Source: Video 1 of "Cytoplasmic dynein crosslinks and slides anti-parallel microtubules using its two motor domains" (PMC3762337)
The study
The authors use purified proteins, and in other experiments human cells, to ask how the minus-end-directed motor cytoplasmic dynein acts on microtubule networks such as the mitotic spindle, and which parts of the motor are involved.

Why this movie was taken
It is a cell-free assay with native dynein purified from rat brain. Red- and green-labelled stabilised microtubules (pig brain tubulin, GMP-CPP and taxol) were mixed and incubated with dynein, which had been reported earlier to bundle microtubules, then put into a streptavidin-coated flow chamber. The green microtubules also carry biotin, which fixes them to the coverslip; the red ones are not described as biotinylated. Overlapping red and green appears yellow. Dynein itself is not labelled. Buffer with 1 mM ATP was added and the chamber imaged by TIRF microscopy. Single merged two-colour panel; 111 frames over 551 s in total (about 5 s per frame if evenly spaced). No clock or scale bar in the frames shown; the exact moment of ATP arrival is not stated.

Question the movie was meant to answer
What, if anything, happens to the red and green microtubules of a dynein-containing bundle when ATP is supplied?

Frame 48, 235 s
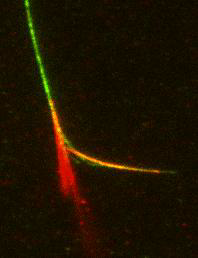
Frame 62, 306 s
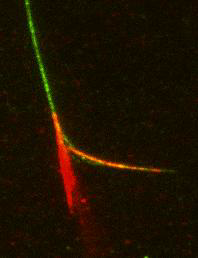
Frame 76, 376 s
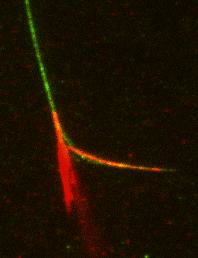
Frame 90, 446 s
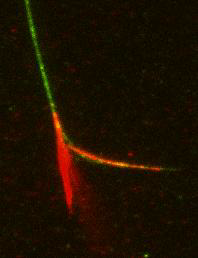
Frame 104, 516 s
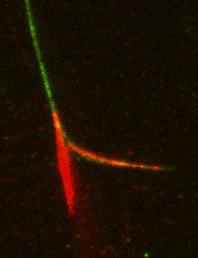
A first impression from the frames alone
The arrested group creeps forward, slips back as a unit, then creeps forward again. Frames: both ends of the group advance slightly until about 335 s, return most of that way between about 345 and 365 s, and the trailing edge regains much of it by 446 s, while the track and the stuck spot do not make the same excursion. Inference: the overlap may store elastic strain that dyneins load and lose when some bridges let go, as in a stalled motor team. Thermal rearrangement or passive relaxation could also give one such excursion.

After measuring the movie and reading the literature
Stalled microtubule group slides back once, then recovers
In one bundle, once, the rear end of a nearly stalled group of microtubules moved back by about a third of a micrometre over roughly half a minute and then slowly regained the ground, while the fixed track did not; the cause is untested.

The tests that would settle the cause cannot be run: there is no ATP-free movie, dynein and polarity are unmarked, and the event happens once in one bundle. In the one other clear arrest among five movies opened, Video 3, nothing similar occurs.

When ATP is supplied, dynein slides red microtubules out of this bundle. Around frame 50 one group nearly stops, its tail on the fixed green track and its front projecting as a short prong. The first reader saw the group creep forward, slip back and creep forward again. The movement is real.

The field drifts smoothly, so I measured position relative to the track's speckles. The tail advances about 3.5 px from frames 50-54 to 66-68, goes back about 2.7 px by frames 73-74, and regains the ground by about frame 93, after which it is flat. The largest other sustained drop is 0.23 px, although a brief 1.8 px dip at frames 86-88 shows how noisy single frames are. The prong tip retreats 2.0-3.9 px at about the same time under all 12 settings tried.

One trap was serious. Colour is stored at half resolution in 16-pixel blocks, and the red edge sticks to a block boundary where it returns. I used brightness and simulated the compression: a steady or arrested edge gives false drops of at most 0.43 px, while an injected 3 px excursion is recovered.

That the group moved "as a unit" is weaker. Tip and edge peak at different times, their correlation runs from 0.22 to 0.82 with method, and they are uncorrelated after frame 78.

The cause is open. The slip is about 0.3 um in 30-35 s, roughly 11 nm/s (scale inferred). A free elastic recoil would be much faster, so "load and snap" is not favoured, though a recoil braked by remaining bridges fits. The speed is near the paper's rat-dynein sliding, 10 +/- 5 nm/s, and a single dynein is shown reversing in an overlap. But this bundle slid at about 35 nm/s before arrest, so the match is suggestive only. I lean towards a brief reversal of dynein-driven sliding, at about 40%; passive rearrangement remains possible.

The paper reports one-way sliding, pauses and single-motor reversals; I found no group reversal in what I read. Back-and-forth sliding of dynein-crosslinked microtubules is known for axonemal dynein. What is left is one slow event of a known kind.

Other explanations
1. Passive thermal or mechanical rearrangement, including the free prong bending, sticking or leaving the TIRF field: about 26%. For: the prongs flutter, the tip is noisy, edge and tip are uncorrelated after frame 78. Against: the trailing edge is on the fixed track, and its late SD is 0.32 px against a drop of about 3 px.
2. Elastic load-and-slip (the first reader's idea): about 22%. For: creep, loss, re-creep is the expected order. Against: free recoil should be much faster (established physics), and there is no repeated cycle; after frame 93 the edge is flat. Recoil slowed by remaining bridges is not excluded.
3. Only rear filaments moved, with a coincidental tip change: about 10%. For: only the ends can be followed, with imperfect timing between them. Against: rear red at track row 112 goes from 140 (frames 58-61) to 72 (66-68) to 149 (74-76), so most of the red at the rear moved.
4. Drift, focus or compression: about 2%. Against: smooth drift, no focus step, forward model at most 0.43 px.

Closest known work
Nearest opened: PMC9232216 (passages). Microtubule pairs crosslinked by oppositely oriented axonemal outer-arm dyneins and DNA origami move back and forth after ATP release. Same: forward and backward dynein-powered sliding of crosslinked microtubules, and the same debate between active reversal and pull-back after detachment. Different: axonemal dynein, about 26 nm and about 10 ms strokes, added links, optical trap, repeated cycles. What is left as new: one slow, about 0.3 um reversal of a stalled multi-filament group with native cytoplasmic dynein, no added links or trap.
PMC3762337 (source, opened): pauses of sliding microtubules and single-motor reversals in overlaps, not a group going back.
PMC6200392 (passages): PRC1-Kif4A sliding stalls into an overlap of constant width; different motor.
PMC5992172 and PMC10662051: seen in search only, not opened.

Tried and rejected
Red-channel edge fitting was abandoned because half-resolution colour snaps it to row 112; luminance was used. Drift, defocus and compression (with positive control) were rejected as causes. Repeated load-slip cycles: no second sustained drop, only a brief 1.8 px dip at frames 86-88. The red end on the right branch shifts about 0.6 px in frames 73-82; not used, as it is a red-channel measure near a block boundary. The edge also jumps forward about 11 px at frames 47-50 in the red channel, around a brightness step between frames 47 and 48; this is outside the claim and was not pursued.

